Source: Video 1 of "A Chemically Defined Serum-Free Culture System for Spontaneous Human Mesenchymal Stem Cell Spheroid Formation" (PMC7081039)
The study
The authors take human mesenchymal stem cells, mainly adipose-derived stem cells (ADSCs) from liposuction tissue, move them from ordinary serum-containing medium into TeSR-E8, a chemically defined serum-free medium, and compare their properties with those of cells kept as a standard monolayer.

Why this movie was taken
It is part of the basic description of ADSCs in TeSR-E8. Cells at passage 3-5 were dissociated with trypsin into single cells and seeded at about 50,000 cells/cm² in conventional tissue culture dishes, with no low-adhesion coating. Imaging is label-free, greyscale transmitted light (phase contrast) on an IncuCyte Zoom live-cell system; there are no fluorescent markers. There is one panel, a field of 1.70 x 1.27 mm; scale bar 300 µm. The printed clock runs from day 0, 0:00 to day 2, 21:00, with frames apparently about 3 h apart (inferred from the frame count). How clock zero relates to seeding is not stated.

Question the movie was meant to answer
How do the shape, attachment and arrangement of ADSCs change, if at all, over about three days in TeSR-E8 medium?

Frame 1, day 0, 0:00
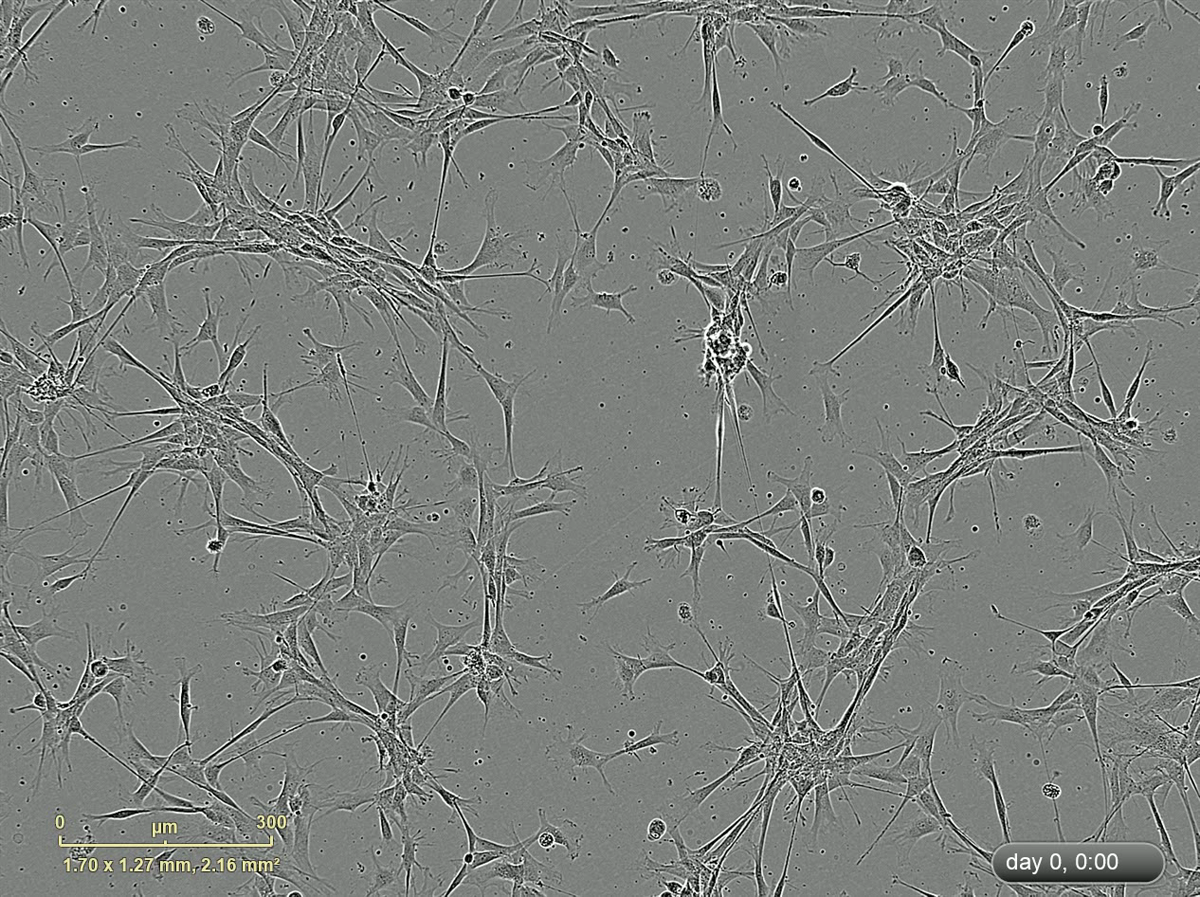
ADSCs are contractile, fibroblast-like stromal cells. Their integrins grip matrix proteins on the dish while actomyosin stress fibres pull against those contacts; cadherins and shared matrix hold neighbouring cells together. In serum-containing medium, fibronectin and vitronectin coat the plastic, and ADSCs typically spread into a flat, aligned monolayer. TeSR-E8 supplies insulin, transferrin, FGF2 and TGF-β but no serum attachment proteins, so on this uncoated plastic the cells must probably rely largely on matrix they secrete or carry over. The experiment therefore tests the balance between gripping the dish and pulling on one another.

At clock zero the cells are already attached and polarised, so the trypsinised suspension must have been seeded some time earlier. They do not form an even sheet: many have gathered into multicellular cords that meet at crowded nodes, leaving bare plastic between. Long, straight, thin processes radiating from nodes suggest tension between cell-cell and cell-substrate contacts, while isolated stellate cells with spiky, retracted-looking edges suggest limited spreading. A few nodes already carry compact, phase-bright clumps of rounded cells, possibly early aggregates, although some bright single cells could be dying, dividing or poorly attached. Whether this network is stable or still contracting cannot be judged from one frame.

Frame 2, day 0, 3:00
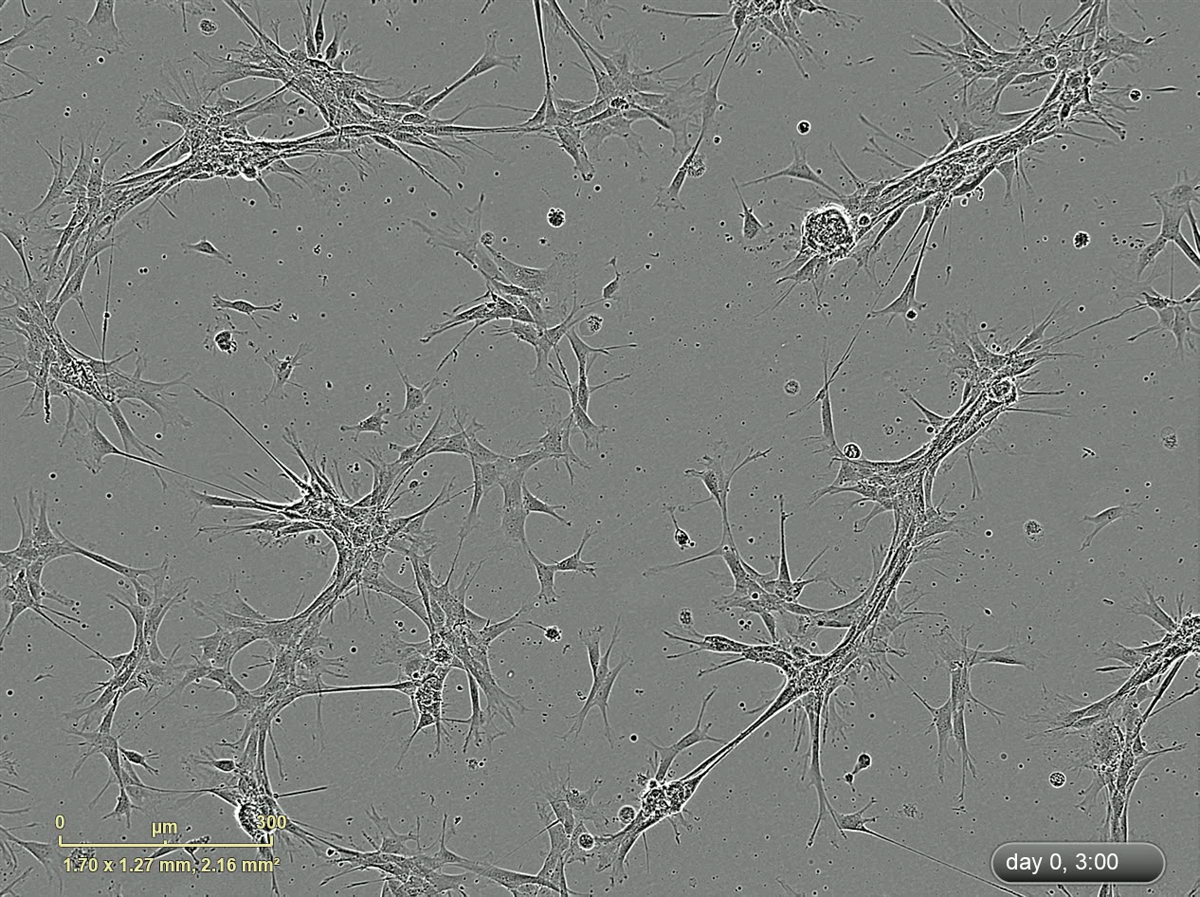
The ADSC network is not stable: it is contracting, with cell-cell pulling apparently winning over adhesion to the dish. Within three hours, loose meshes have condensed into fewer, thicker cords of tightly aligned cells, and bare plastic has widened between them. At the end of one cord, cells have packed into a smooth-edged, phase-bright spheroid about 75 µm across, while another cord carries a smaller rounded clump.

Actomyosin tension probably draws joined cells together, and weak matrix contacts slip or release. Cadherin adhesion and cortical tension would then round the mass by minimising its exposed surface. The central clump is gone from its former position; it may have been reeled into the neighbouring cord, but a three-hour gap prevents tracing it. Rearrangement over 100 µm or more favours collective contraction over proliferation, although migration may contribute. Fine processes still anchor the cords, and scattered stellate cells remain attached, so detachment is only partial.

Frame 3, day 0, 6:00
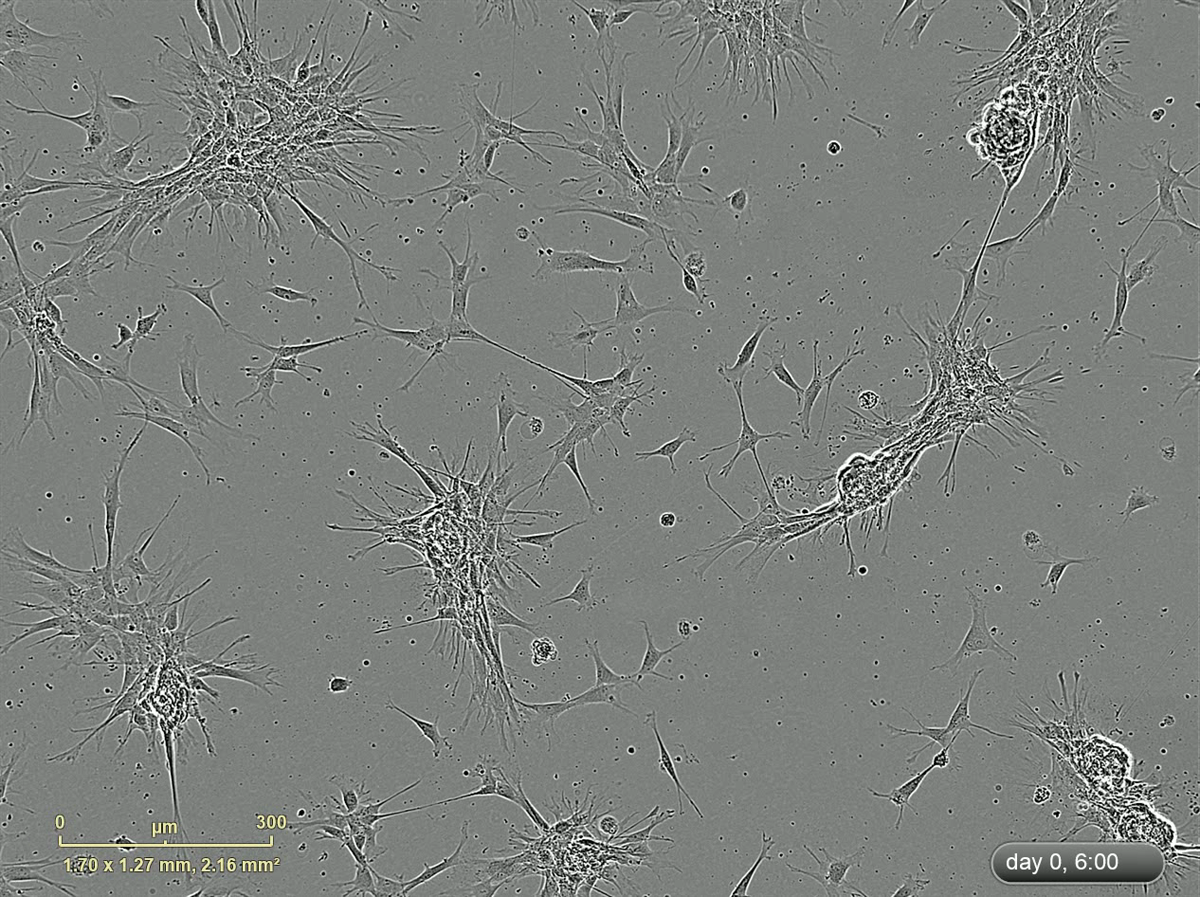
The ADSC network is breaking up into separate contracting islands, so the cords look like a passing stage. The long right-hand cord has lost its lower branches and shortened to a stub with a new phase-bright mound, and two more mounds have rounded up in the lower-right cord. What is probably the earlier spheroid now sits almost 300 µm farther back along its own shortened cord, larger and knobbly, with a taut strand linking it to the next aggregate. About 100 µm/h is fast for crawling MSCs, so it was probably towed by actomyosin recoil as distal anchors failed, gathering cells on the way.

Elsewhere, aggregates still spread on the dish are fringed by radial processes, probably adhesions and retraction fibres resisting inward pull; outward migration could look similar, but the loss of connecting cords favours retraction. Spindle and stellate cells remain attached between islands, so single cells can still grip this plastic; cells joined to others are the ones pulled into mounds.

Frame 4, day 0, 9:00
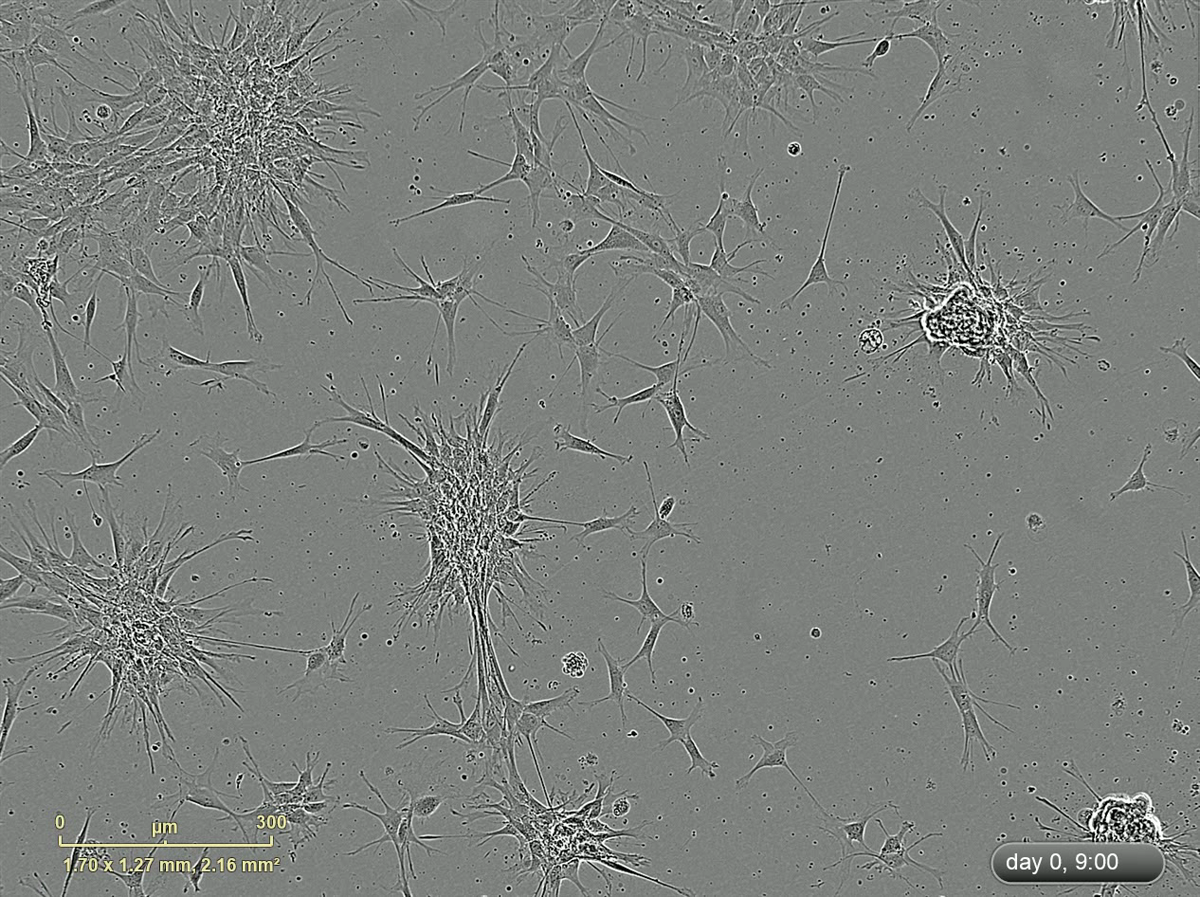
The contracting right-hand ADSC cord has collapsed onto itself: its outer end let go, and one compact dome about 100 µm across now sits near the cord's former spread centre, inside a skirt of anchored cells. The phase-bright mound shifted more than 200 µm toward that centre while a nearby isolated cell barely moved, leaving bare plastic behind it. This supports towing by actomyosin tension once weak anchors slipped. The strand to the upper spheroid is gone, and the spheroid is no longer in view, perhaps having recoiled past the field edge.

The two lower-right mounds have become one, probably by fusion, though one may have left the field.

Aggregation is uneven. On the left, aggregates remain spread star shapes, and flat cells still adjoin them. The central one now joins its lower neighbour through a taut bundle, so the earlier picture of simple break-up into islands needs qualifying: some islands link again.

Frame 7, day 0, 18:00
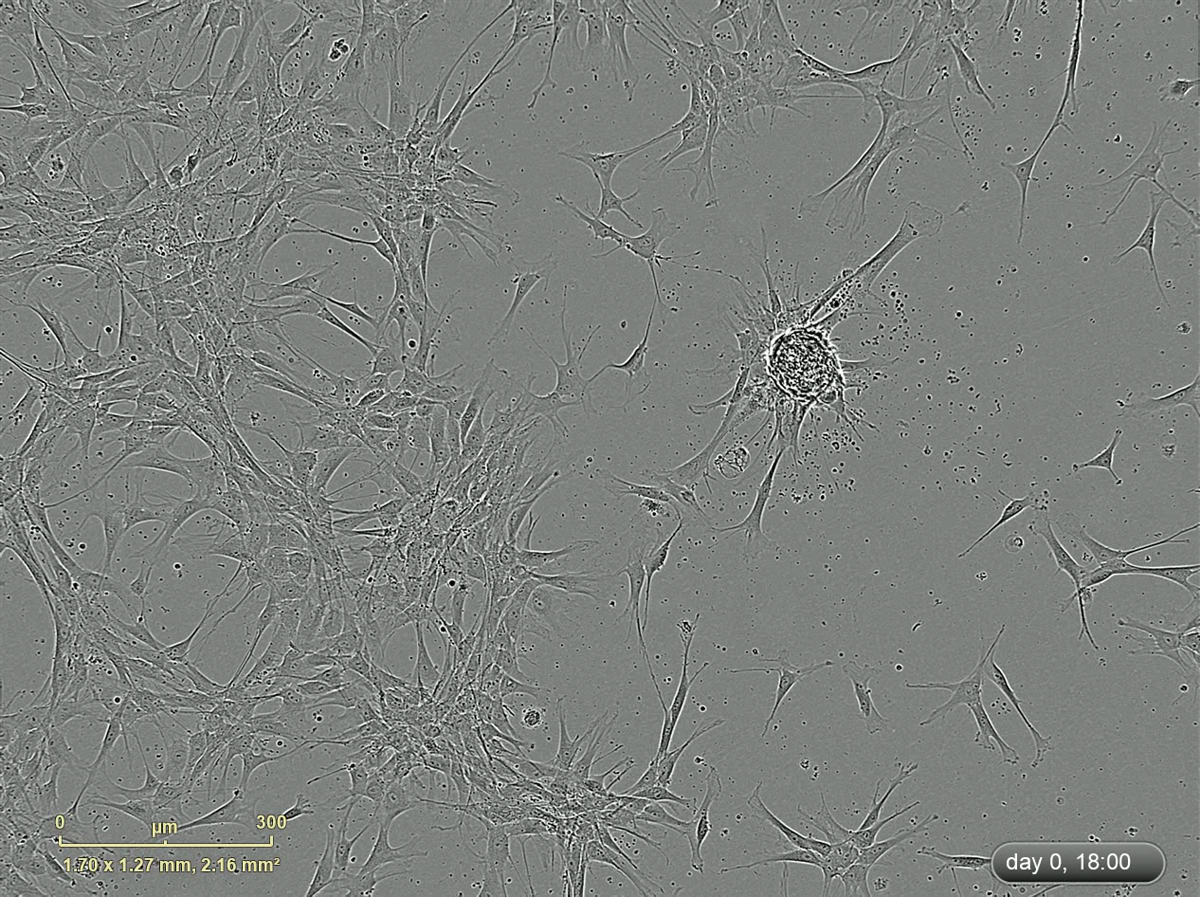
The system splits into two behaviours. The star-shaped ADSC aggregates on the left have reversed course: they loosened and widened in place until their fringes met, then merged into an open meshwork of flattened, partly aligned cells. That corrects my view that joined cells are the ones pulled into mounds, and in this region the radial processes now fit outward spreading better than retraction. Adhesion has probably caught up with contractility here, perhaps as cells deposited fibronectin-rich matrix; incoming or dividing cells may also contribute.

The dome on the right instead stayed compact and became rounder, as expected if cortical tension and cell-cell cohesion dominate. It moved only about 20 µm in the first three hours, then about 240 µm toward the meshwork over the next six after linking with neighbouring stellate cells, leaving particles, perhaps adhesion remnants, in its wake. Those links probably towed it. Spread cells at its base, one with a broad lamella, could be leaving it or anchoring it. The lower-right mound left the field, so its fate is unknown.

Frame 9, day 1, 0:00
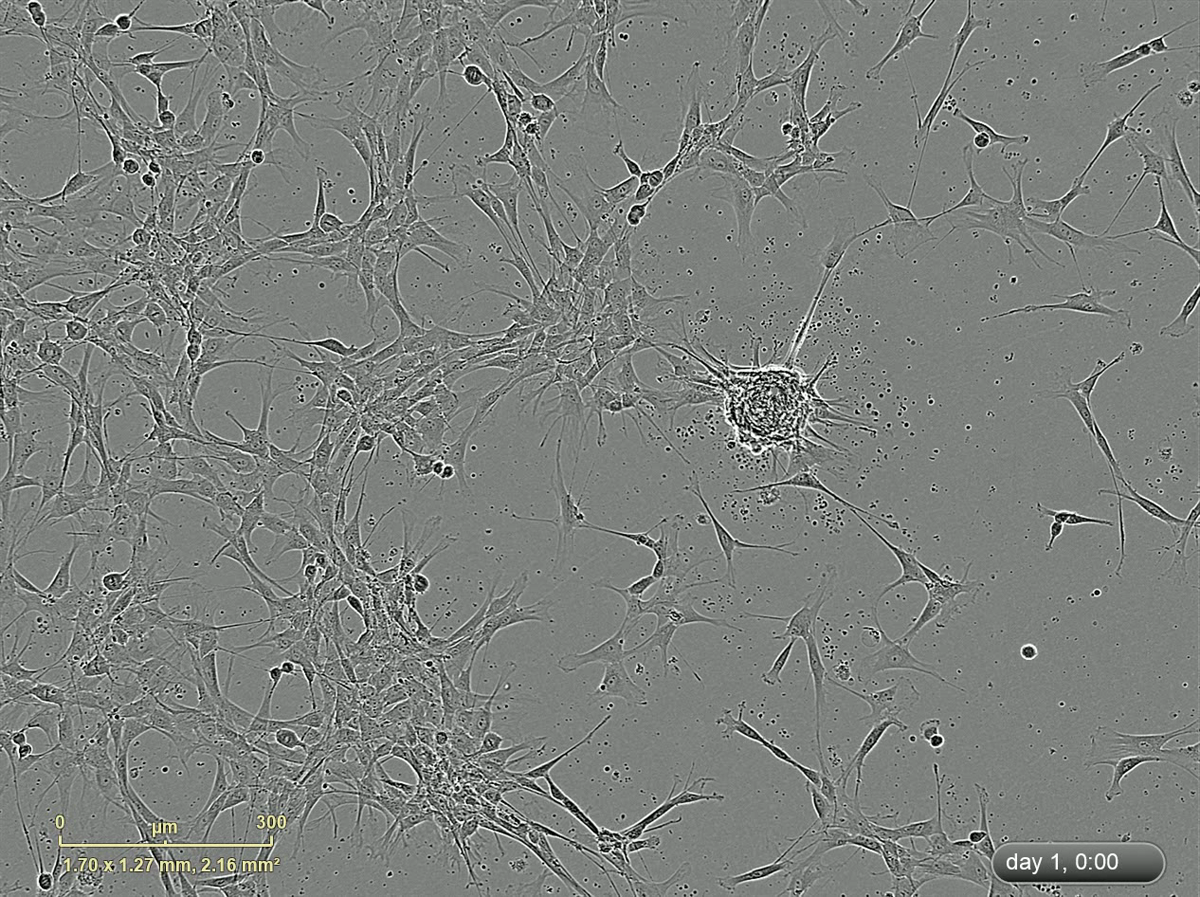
The ADSC meshwork is still reorganising and extends toward the dome. Within the first three hours, a multicellular node formed where only a few stellate cells had stood. That is too fast for division alone, so cells probably moved in and stayed joined. By day 1, 0:00, fine processes and cells at its edge bridge to the dome.

The dome stays compact but becomes slightly broader and more angular, as though links are pulling it against its cortical tension. Most of its modest shift came in the last three hours. The lamella-bearing cell seen earlier is no longer linked to it, and a different taut process now is, so these contacts turn over within hours.

Dozens of rounded cells, several in touching pairs, appear mainly in the final three hours. They are probably dividing, perhaps driven by FGF2 and insulin. Without resolved chromosomes or daughter cells re-spreading, however, detachment or death remains possible, and a focus change could exaggerate their contrast.

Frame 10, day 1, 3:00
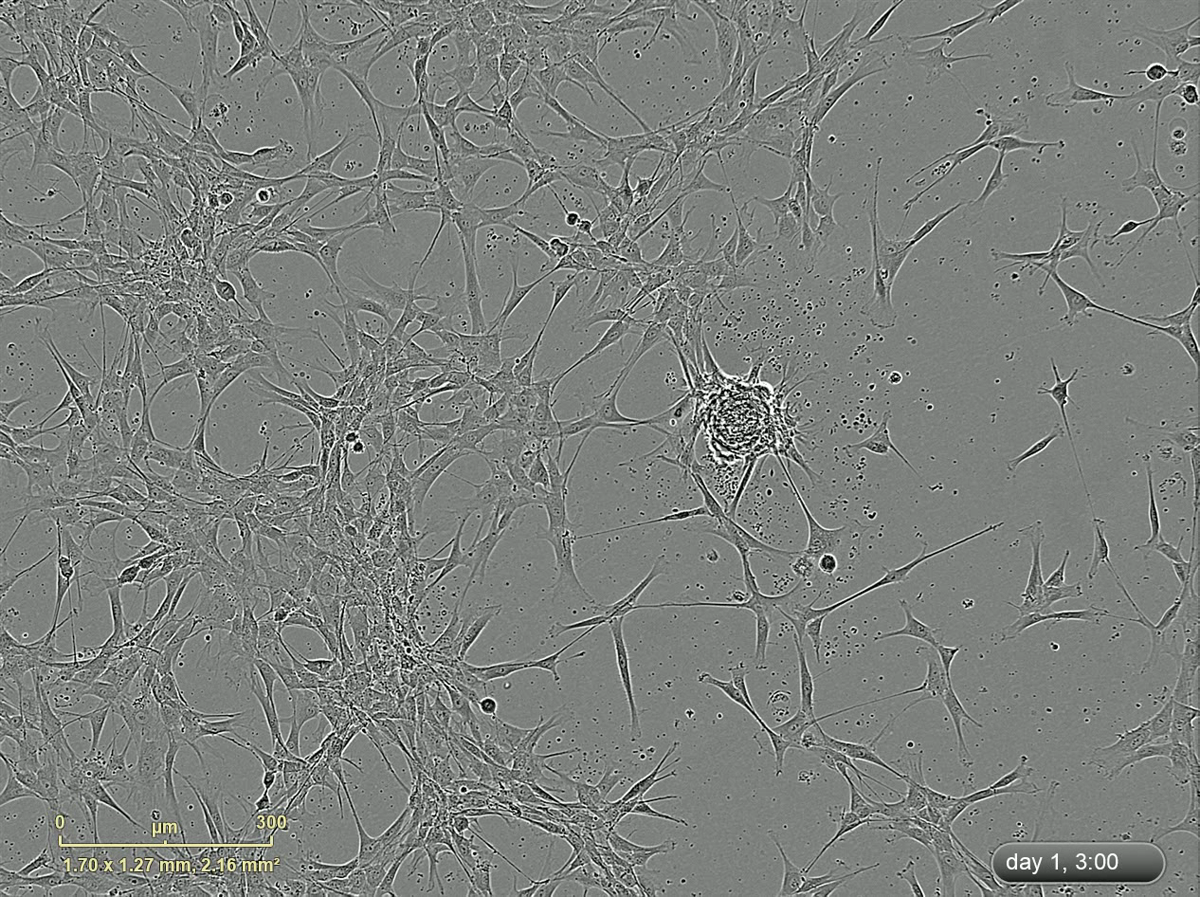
The ADSC meshwork is tightening its hold on the dome. The dome has moved roughly 45 µm toward the meshwork while staying compact, and several short bridges now join it to aligned cells on that side. The long taut process on its opposite side is gone, which would remove a counter-pull. Two new taut processes reach stellate cells below it, so actomyosin tension is probably being redistributed among short-lived anchors. The dome could be drawn in whole or could crawl on its basal cells; these frames cannot separate the two.

Between dome and meshwork, stellate cells have lengthened and joined tip to tip around open spaces, turning bare plastic into network within three hours. Migration and elongation best explain that speed.

The rounded cells have fallen to about half their earlier number, from roughly three dozen to about twenty, without obvious new gaps in the meshwork. This fits brief mitotic rounding followed by re-spreading, with some cells probably still entering division, and argues against widespread death of attached cells. Loosely attached cells washing away, or a focus change, remains possible, since no daughter pair can be followed.

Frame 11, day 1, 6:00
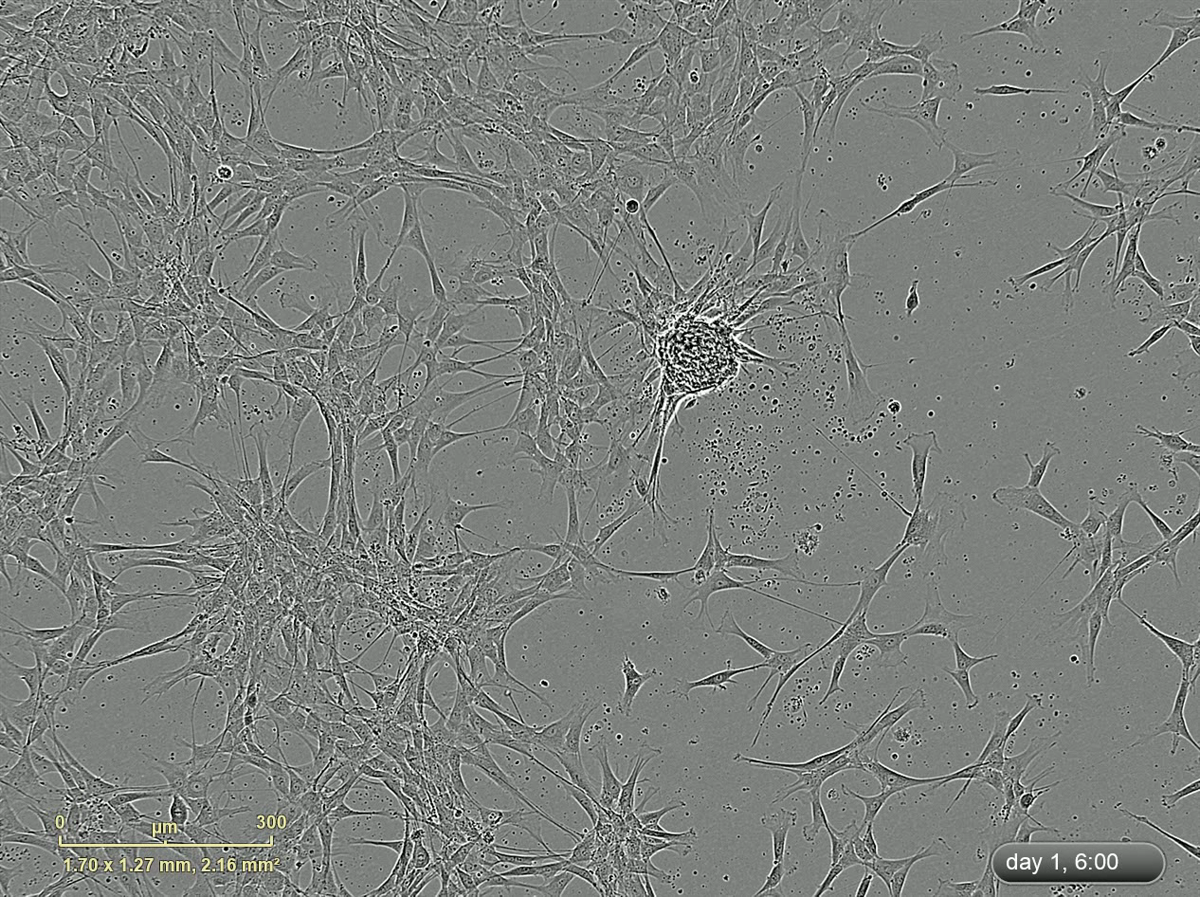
The meshwork is winning the tug of war over the dome, which has moved about 110 µm farther toward it, more than twice the shift of the previous interval, while staying compact and becoming rounder. A fan of elongated ADSCs now spreads from the dome's leading side into neighbouring network, consistent with traction from attached cells. The two taut processes that held stellate cells below are gone; a single tapered bundle with a frayed tip trails there instead. Probably these rear contacts slipped or merged as actomyosin tension rose, and the dome's cortex then pulled it rounder. Towing seems likelier than crawling alone, but basal cells could still contribute.

The stellate cells released from the dome did not collapse; they form a chain joined to the meshwork. Within the meshwork, cells align into taut bundles bordering open spaces and converge on a dense node, so contractility persists alongside spreading. Few rounded cells remain, so the earlier burst was transient.

